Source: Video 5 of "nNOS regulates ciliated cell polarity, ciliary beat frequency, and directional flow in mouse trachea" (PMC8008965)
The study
The authors cut open and flatten freshly dissected mouse tracheas, keep them alive in a viewing chamber, and film beating cilia and the fluid flow they generate, to ask what nitric oxide made by neuronal nitric oxide synthase (nNOS), and its possible messenger cGMP, do in ciliated cells.

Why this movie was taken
It belongs to the tests of 8-Br-cGMP, a cell-permeant cGMP analog. Two panels play side by side, both wild-type: left ("wt") without the drug, right ("wt+8-Br-cGMP") with it; the related figure gives a 30 min treatment. Whether both panels show the same region is not stated. Green is fluorescent wheat germ agglutinin, which stains the cilia; red to orange spots are taken to be the 0.2 µm fluorescent beads added to follow the flow. Scale bar 10 µm. The printed clock runs from 00:00 to 06:36 "sec", probably 6.36 s, since recordings typically lasted 5–10 s.

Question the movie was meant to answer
How do ciliary beating and bead movement compare between wild-type trachea with and without 8-Br-cGMP?

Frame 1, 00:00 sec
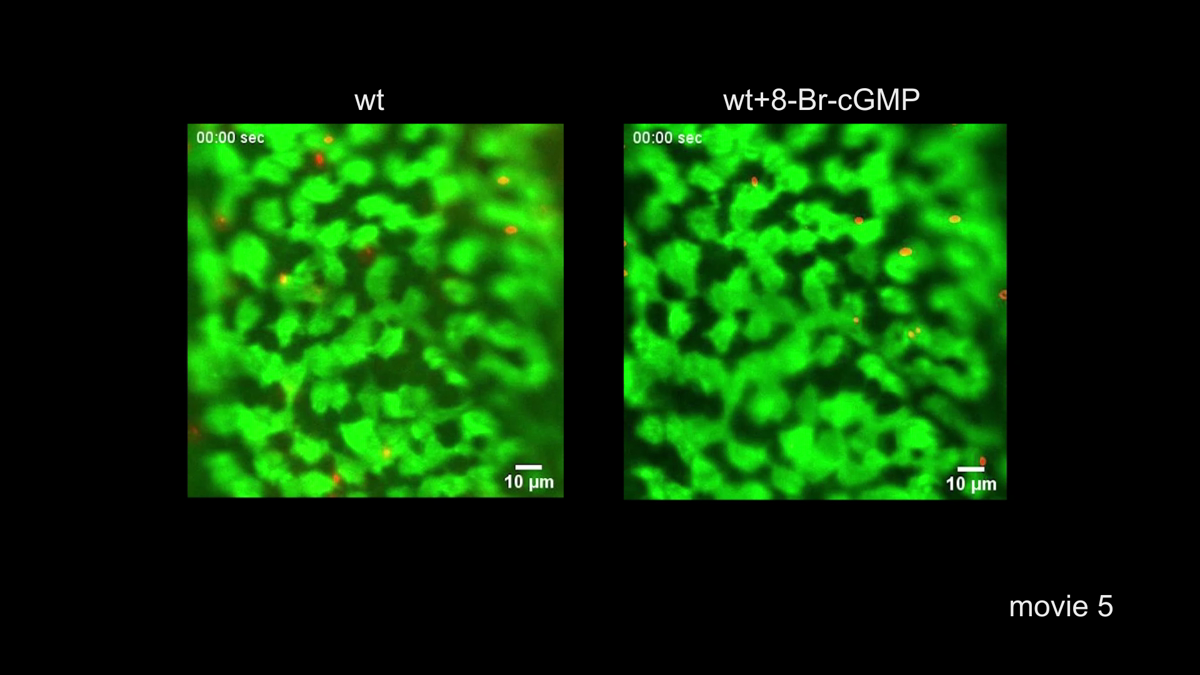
The tissue is the mouse tracheal epithelium seen face-on, a mosaic of multiciliated cells and cells without cilia. Wheat germ agglutinin, which binds sugars on the ciliary surface, marks each multiciliated cell as a tuft a few micrometres to about 10 µm across, some merging with their neighbours. The unlabelled gaps are probably mostly secretory cells. In living airway, dynein motors bend each cilium many times a second, and cells sharing a polarity push fluid and mucus toward the larynx.

In other airway work, NO activates soluble guanylate cyclase, and the resulting cGMP can stimulate beating through protein kinase G. By supplying a cGMP analog directly, the experiment asks whether raising this signal changes beating and transport when nNOS is intact.

Both epithelia carry dense ciliary tufts, and the tuft pattern matches closely between panels, so this is probably one field filmed before and after treatment. The drug has therefore not grossly stripped cilia. Scattered beads lie over the tissue in both; several in the treated panel are oval, which could be motion during exposure or defocus. Tufts toward one edge blur, probably because the tissue curves out of focus. A single frame cannot yet reveal beat frequency, flow speed or direction.

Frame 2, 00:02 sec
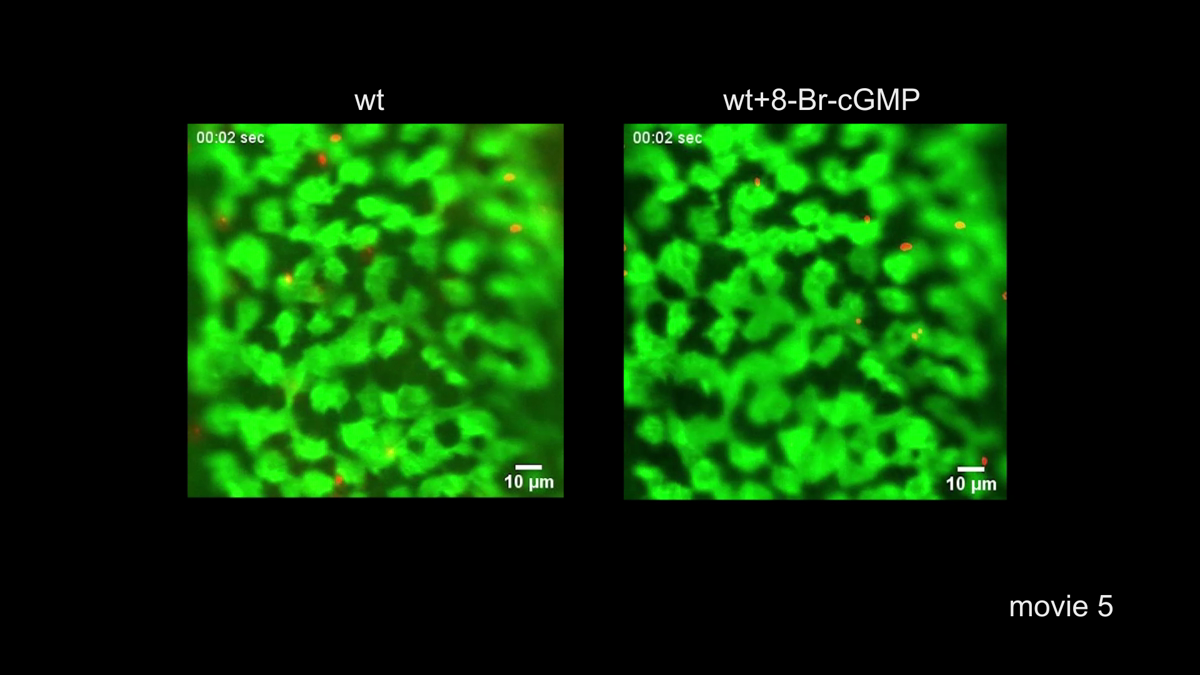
The cilia are bending, and the fluid above them is probably already carrying beads. Tufts in both epithelia stay in place while their outlines change, some gaps narrowing and others opening, as expected if many cilia tilt together while their cells stay put. If the clock counts hundredths, the interval is about 0.02 s, only part of a beat at the 10–20 Hz typical of airway cilia, so this samples one phase of the stroke.

Most beads in both panels shift toward the blurred edge of the tissue by up to about 3 µm, although a few dim ones in the untreated panel barely move and are perhaps stuck or out of the main flow. The largest shifts would mean over 100 µm/s, plausible for live trachea. The shared direction suggests aligned ciliary polarity, but beads near the tips can also rock with each stroke, so net transport is unproven. The shifts overlap between panels, leaving no clear effect of 8-Br-cGMP yet.

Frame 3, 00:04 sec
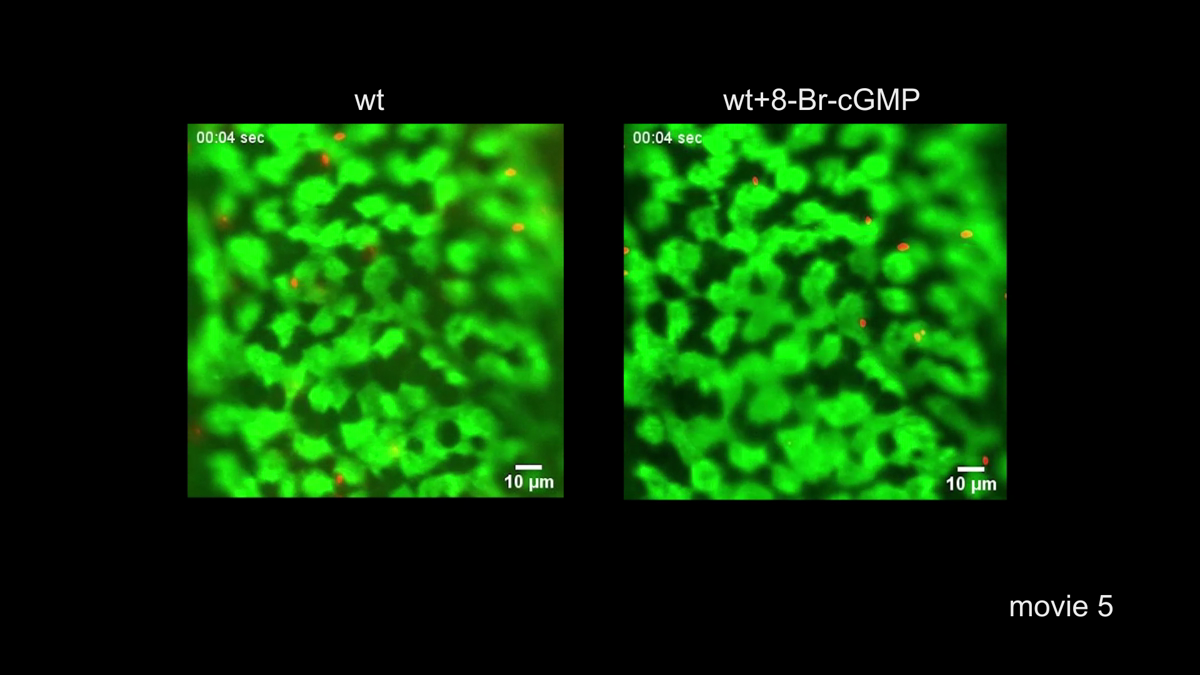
The cilia have swung on to another phase of their stroke, in both epithelia. Tufts keep their places but change outline: in the treated tissue a dark gap opens inside a merged group of tufts, and in the untreated tissue the rounded gaps near one corner look clearer. Probably the ciliary shafts have tilted away from the non-ciliated or sparsely covered surface they overhung.

The beads now move less uniformly. In untreated tissue most still advance toward the blurred edge, by about 1–3 µm. In treated tissue one bead near that edge jumps about 4 µm, others advance 1–2 µm, and two step back by roughly 1 µm. This weakens the shared direction noted earlier and favours beads near the tips rocking with the beat, perhaps while others ride the flow; local eddies could also reverse them. One fast bead does not show that 8-Br-cGMP speeds transport; that needs tracks over many beats.

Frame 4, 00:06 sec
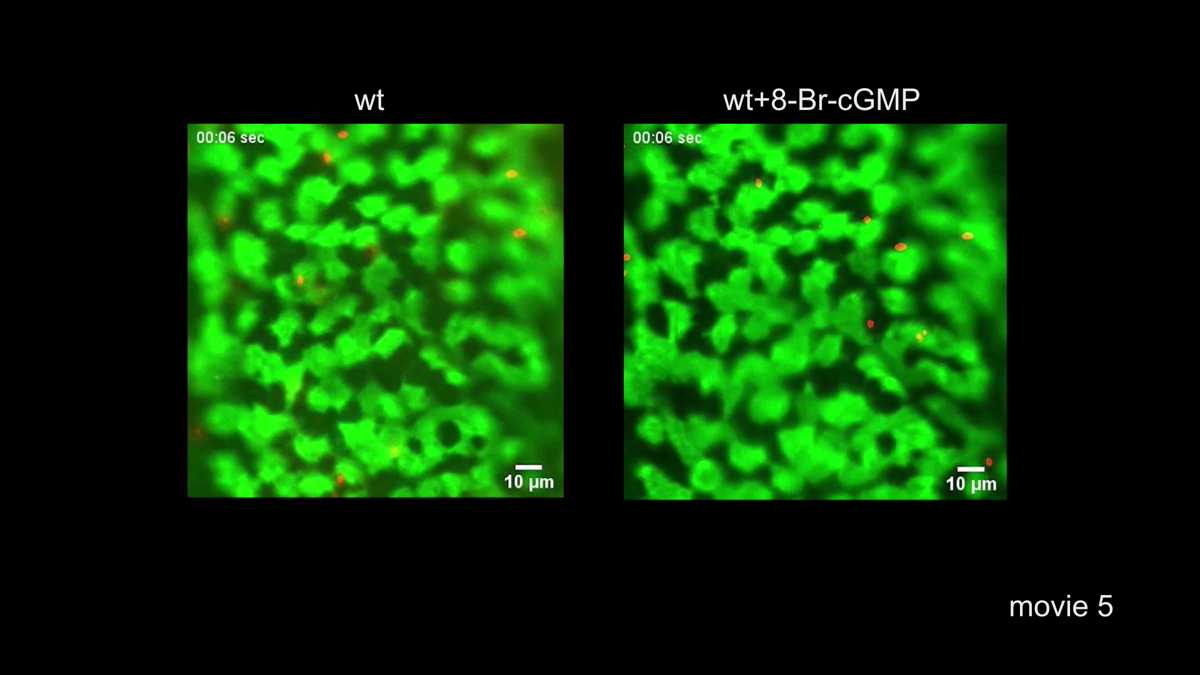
The cilia continue their stroke, and in the treated epithelium tufts that had overlapped now separate. A nearly continuous band breaks into individual tufts and several rounded ones turn angular, probably because shafts that had leaned across cell borders have swung to another angle. Untreated tufts change outline more subtly. This could reflect a different stroke phase rather than stronger beating under 8-Br-cGMP. If the clock counts hundredths, 0.06 s has now passed, about one beat at 10–20 Hz, too little to measure frequency.

Bead motion stays uneven. In treated tissue one bead beside a tuft advances about 3 µm toward the blurred edge, while two others retreat by roughly 1 µm or less. In untreated tissue the larger steps are about 1.5–2.5 µm, one mostly sideways, and dim beads barely move. Rocking by nearby cilia superimposed on a net current would fit, as would beads at different heights. The ranges still overlap, so no drug effect is established.

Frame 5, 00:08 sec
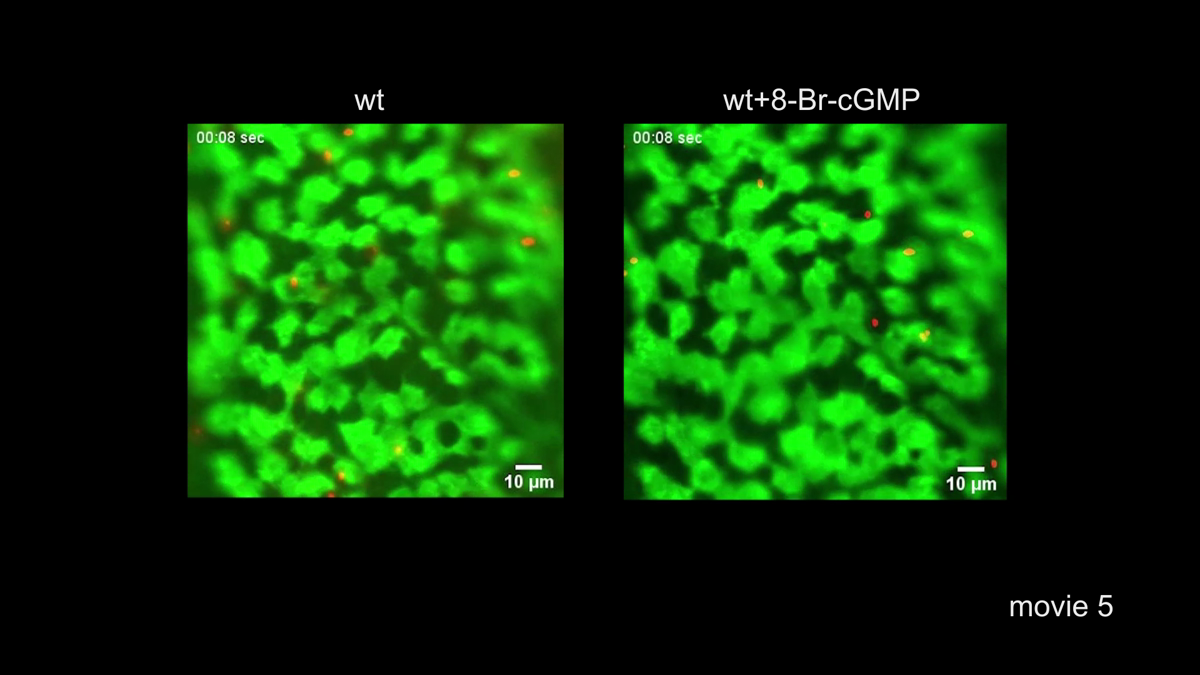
The cilia in both epithelia keep sweeping, and the beads move more coherently in the treated tissue this time. There most beads advance about 1–4 µm toward the blurred edge and none clearly retreats, although one moves about 2 µm mainly sideways past a tuft. This supports a net current, with the earlier backward steps perhaps reflecting local rocking or eddies.

The fastest bead, however, is now in untreated tissue: it moves about 5 µm, or roughly 230 µm/s if the clock counts hundredths, while another retreats about 2 µm. Such unevenness probably reflects bead height and the phase of nearby cilia, and large steps are not peculiar to 8-Br-cGMP.

In treated tissue some neighbouring tufts run together again while nearby gaps widen; untreated tufts also change outline, some becoming more pointed. Cells at different phases, perhaps in metachronal waves, could produce this. The frames still establish no drug effect on beat frequency or transport.

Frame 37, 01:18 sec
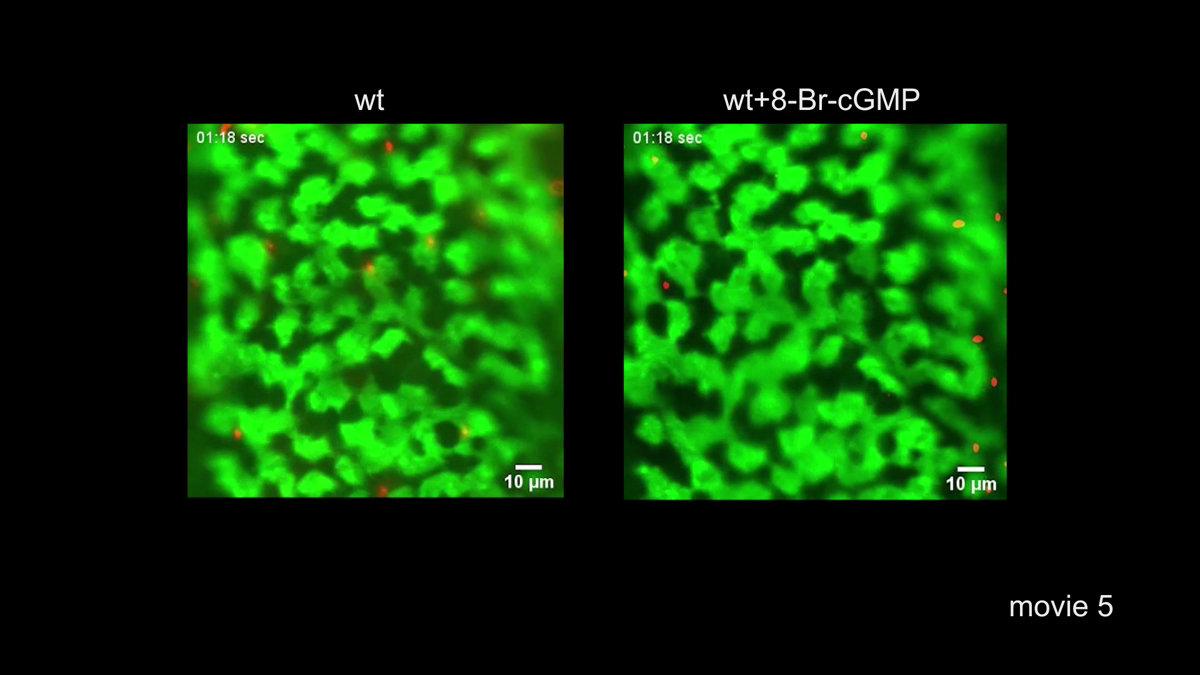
The treated epithelium now shows a faster and more uniform rhythm than the untreated one. Since the last note, about 0.7 s if the clock counts hundredths, the typical patch of untreated tuft brightens and dims once in about five frames (roughly 9.5 Hz) and the typical treated patch once in about four (roughly 11.5 Hz). About a quarter of untreated patches beat far more slowly, below about 5.5 Hz, against some 2% with 8-Br-cGMP. The tuft map has not changed, so the drug seems to alter how existing cilia beat.

Both sets of cilia drive a net current. In the last 0.09 s treated beads advance about 4–7 µm toward the blurred edge, and one about 12 µm while drifting sideways; untreated beads gain about 0.5–5 µm, most near 2–3 µm, and one swings back before advancing. The untreated bead that jumped about 5 µm earlier kept going, covering some 17 µm more in about 0.33 s before it was lost near the blurred edge, so its jump was a pulse within real transport.

The treated tissue's central beads have been replaced by a cluster near the blurred edge. Faster flow under 8-Br-cGMP would fit, but so would differences in bead height or supply.

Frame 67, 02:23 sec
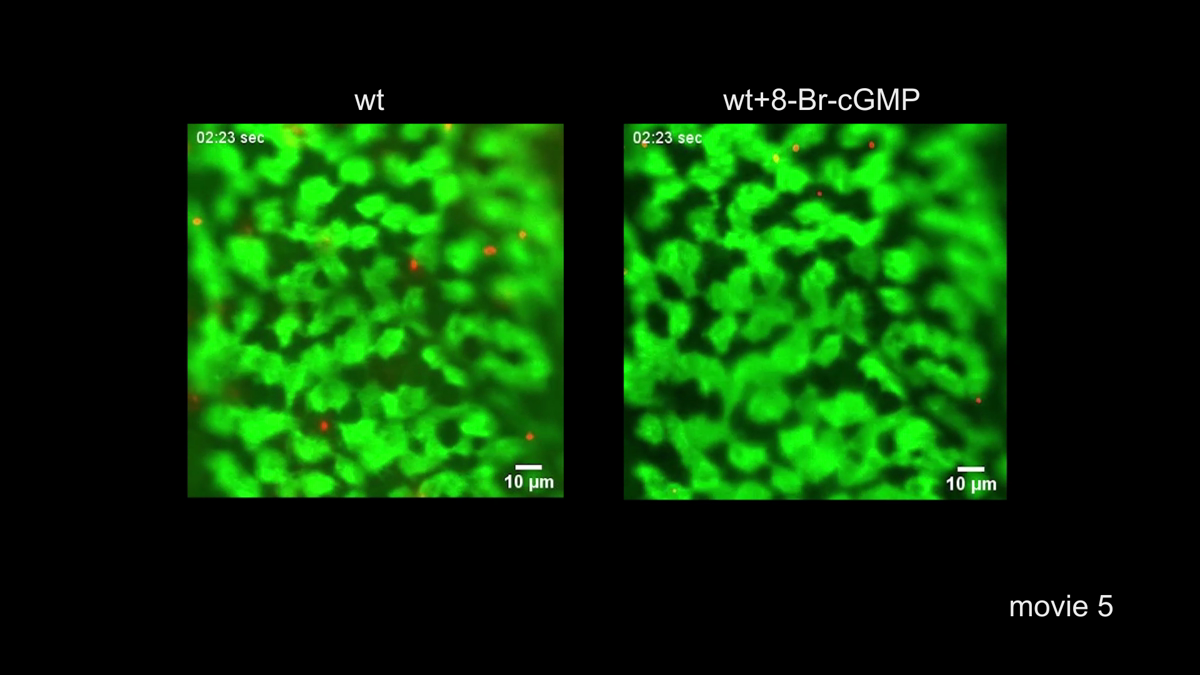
The cilia have kept the current running across both epithelia, and its direction has not changed. In the last 0.09 s, assuming hundredths, the five beads that can be followed clearly in treated tissue advance about 5–8 µm toward the blurred edge (roughly 60–90 µm/s). Untreated beads advance about 1–4 µm (roughly 15–50 µm/s), with brief pauses and a little sideways drift.

This second sample repeats the earlier difference, with different beads in the treated tissue, and strengthens the case for faster transport under 8-Br-cGMP. The beat difference holds too: about five frames per cycle without the drug and four with it, and the slow untreated cells stay slow. Since the typical frequencies differ by only about a fifth, the slow cells, stroke size or coordination may also matter for flow. Most of the treated beads lie together in one corner, so local flow and bead height remain alternatives.

The beads that had clustered near the blurred edge are gone, probably carried onward, while one at the opposite edge stays put and may be stuck. The tuft pattern persists in both tissues, so cilia coverage has not visibly changed.

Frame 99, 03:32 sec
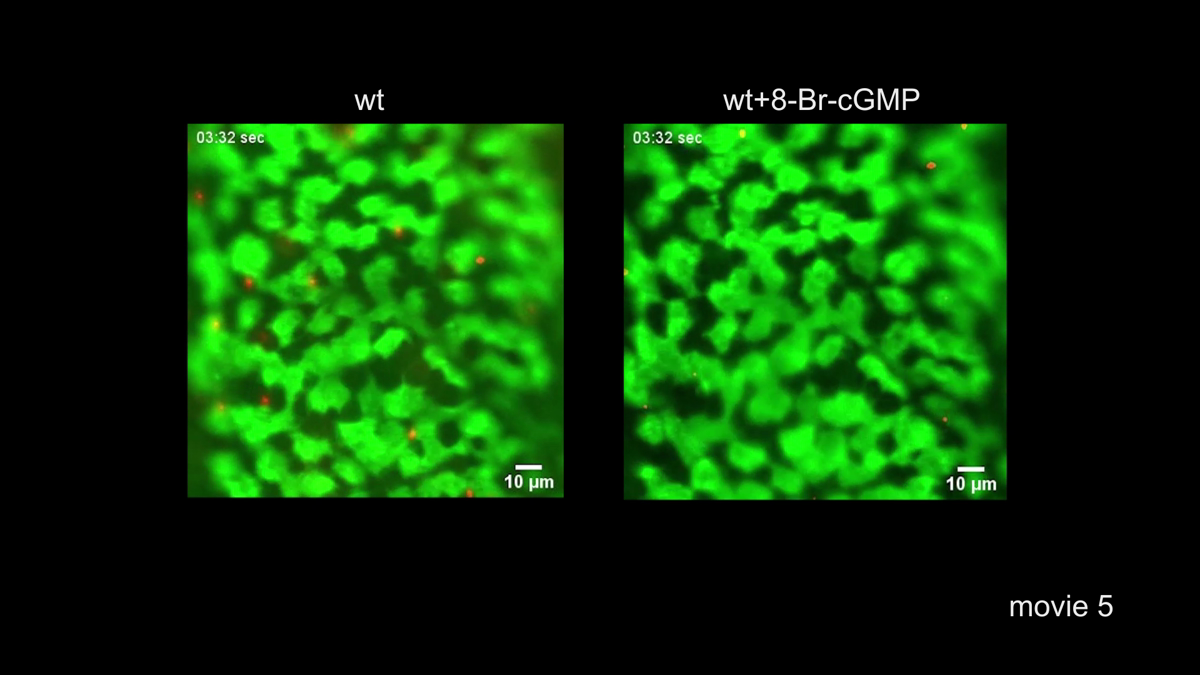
The cilia keep the net current running in both epithelia, still toward the blurred edge, and beads rather than tufts have turned over. In the last 0.09 s or so, most treated beads advance about 4–8 µm (roughly 45–90 µm/s). One near the margin covers about 17 µm while drifting sideways, in two bursts with a pause and slight slip back between them, as a bead close to the tips might. Another, over a sparsely ciliated gap, barely moves. Untreated beads mostly gain about 1.5–8 µm (roughly 15–90 µm/s), and one slips back about 1 µm.

The ranges overlap more than in the two previous samples, but the typical bead still travels about twice as far in treated tissue, near 6 µm against near 3 µm, so the case for faster transport stands. Untreated tissue has more beads in view, some dim and defocused, which fits tracers at several heights above the cilia, where flow speed would probably differ. The treated bead at the edge opposite the blurred one has not moved since the last note, supporting adhesion there.

Tufts keep their arrangement in both tissues, and their rhythms still differ, so any gain would come from how cilia beat, not from how many there are.

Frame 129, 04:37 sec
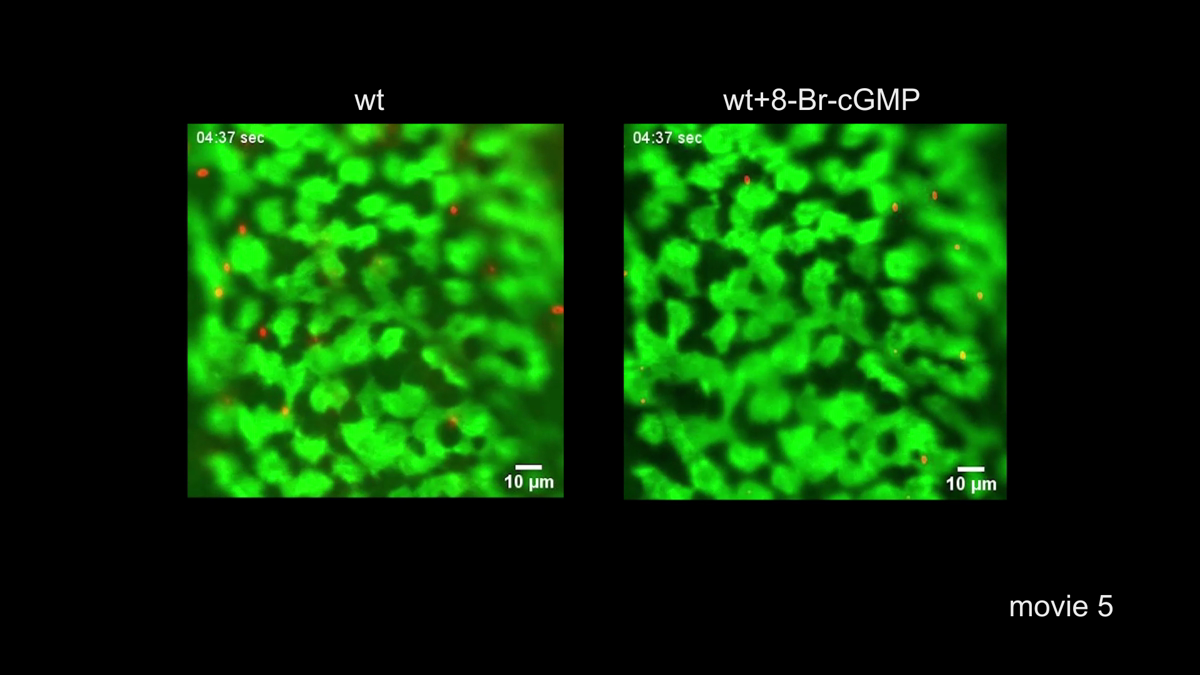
The cilia are still driving a net current toward the blurred edge in both epithelia, and the transport gap between them persists. In the last 0.09 s, assuming hundredths, treated beads advance roughly 3.5–12 µm (about 40–145 µm/s), most near 5–8 µm, apart from one that hardly moves. Some twenty untreated beads gain roughly 1.5–7 µm (about 15–80 µm/s), most near 2.5–4 µm.

The ranges still overlap, but the typical treated bead again goes farther. Treated beads now lie in several parts of the field and nearly all move quickly, so a fast stream in one corner is a less likely explanation. Bead height remains one, because several untreated beads are dim and defocused. The treated bead at the opposite edge still has not moved, so it is probably stuck.

The tufts hold their arrangement, with outlines changing only within the beat. The untreated cilia are still typically slower, near 9.5 Hz against 11.5 Hz, with about a quarter of their patches slower than 5.5 Hz. Frequency is therefore at least part of the difference; changes in stroke or coordination could add to it but are not separated here.

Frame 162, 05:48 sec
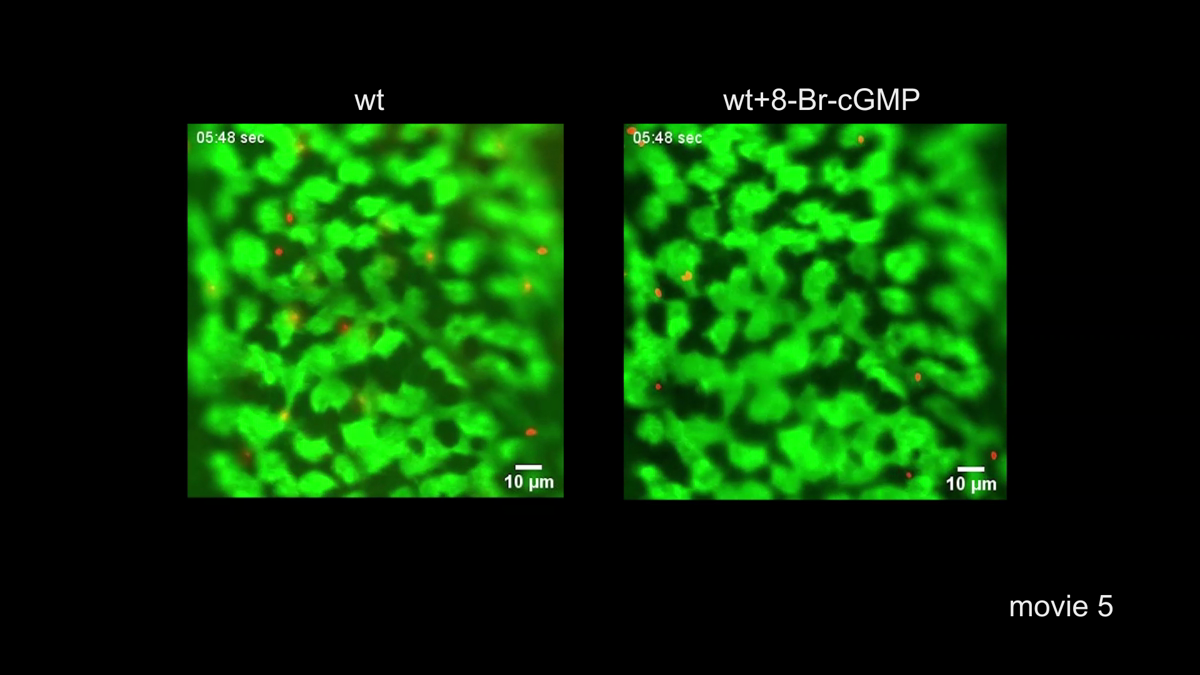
The cilia keep both currents running toward the blurred edge, and the transport difference persists. In the last 0.09 s, assuming hundredths, most treated beads advance about 4.5–10 µm (roughly 50–120 µm/s), including an elongated spot, perhaps two beads, that crosses one tuft. Most untreated beads gain about 1.5–4 µm (roughly 15–50 µm/s), but one covers about 9.5 µm, so untreated cilia can also drive fast transport.

Slow or reversing beads show how the strokes act on them. An untreated bead beside a tuft swings back about 6 µm, then returns within a frame. It had arrived from upstream only a few frames before, so it is probably in transit and caught by the return stroke of nearby cilia, rocking while it is carried. A treated bead over a sparsely ciliated gap gains only about 1 µm, perhaps because it lies low or far from beating cilia, where flow is weak.

The tuft arrangement is unchanged, and so is the rhythm: most treated patches beat near 11.5 Hz while untreated ones still range from below 5 to over 12 Hz. Faster flow under 8-Br-cGMP remains likely, with bead height still uncontrolled.

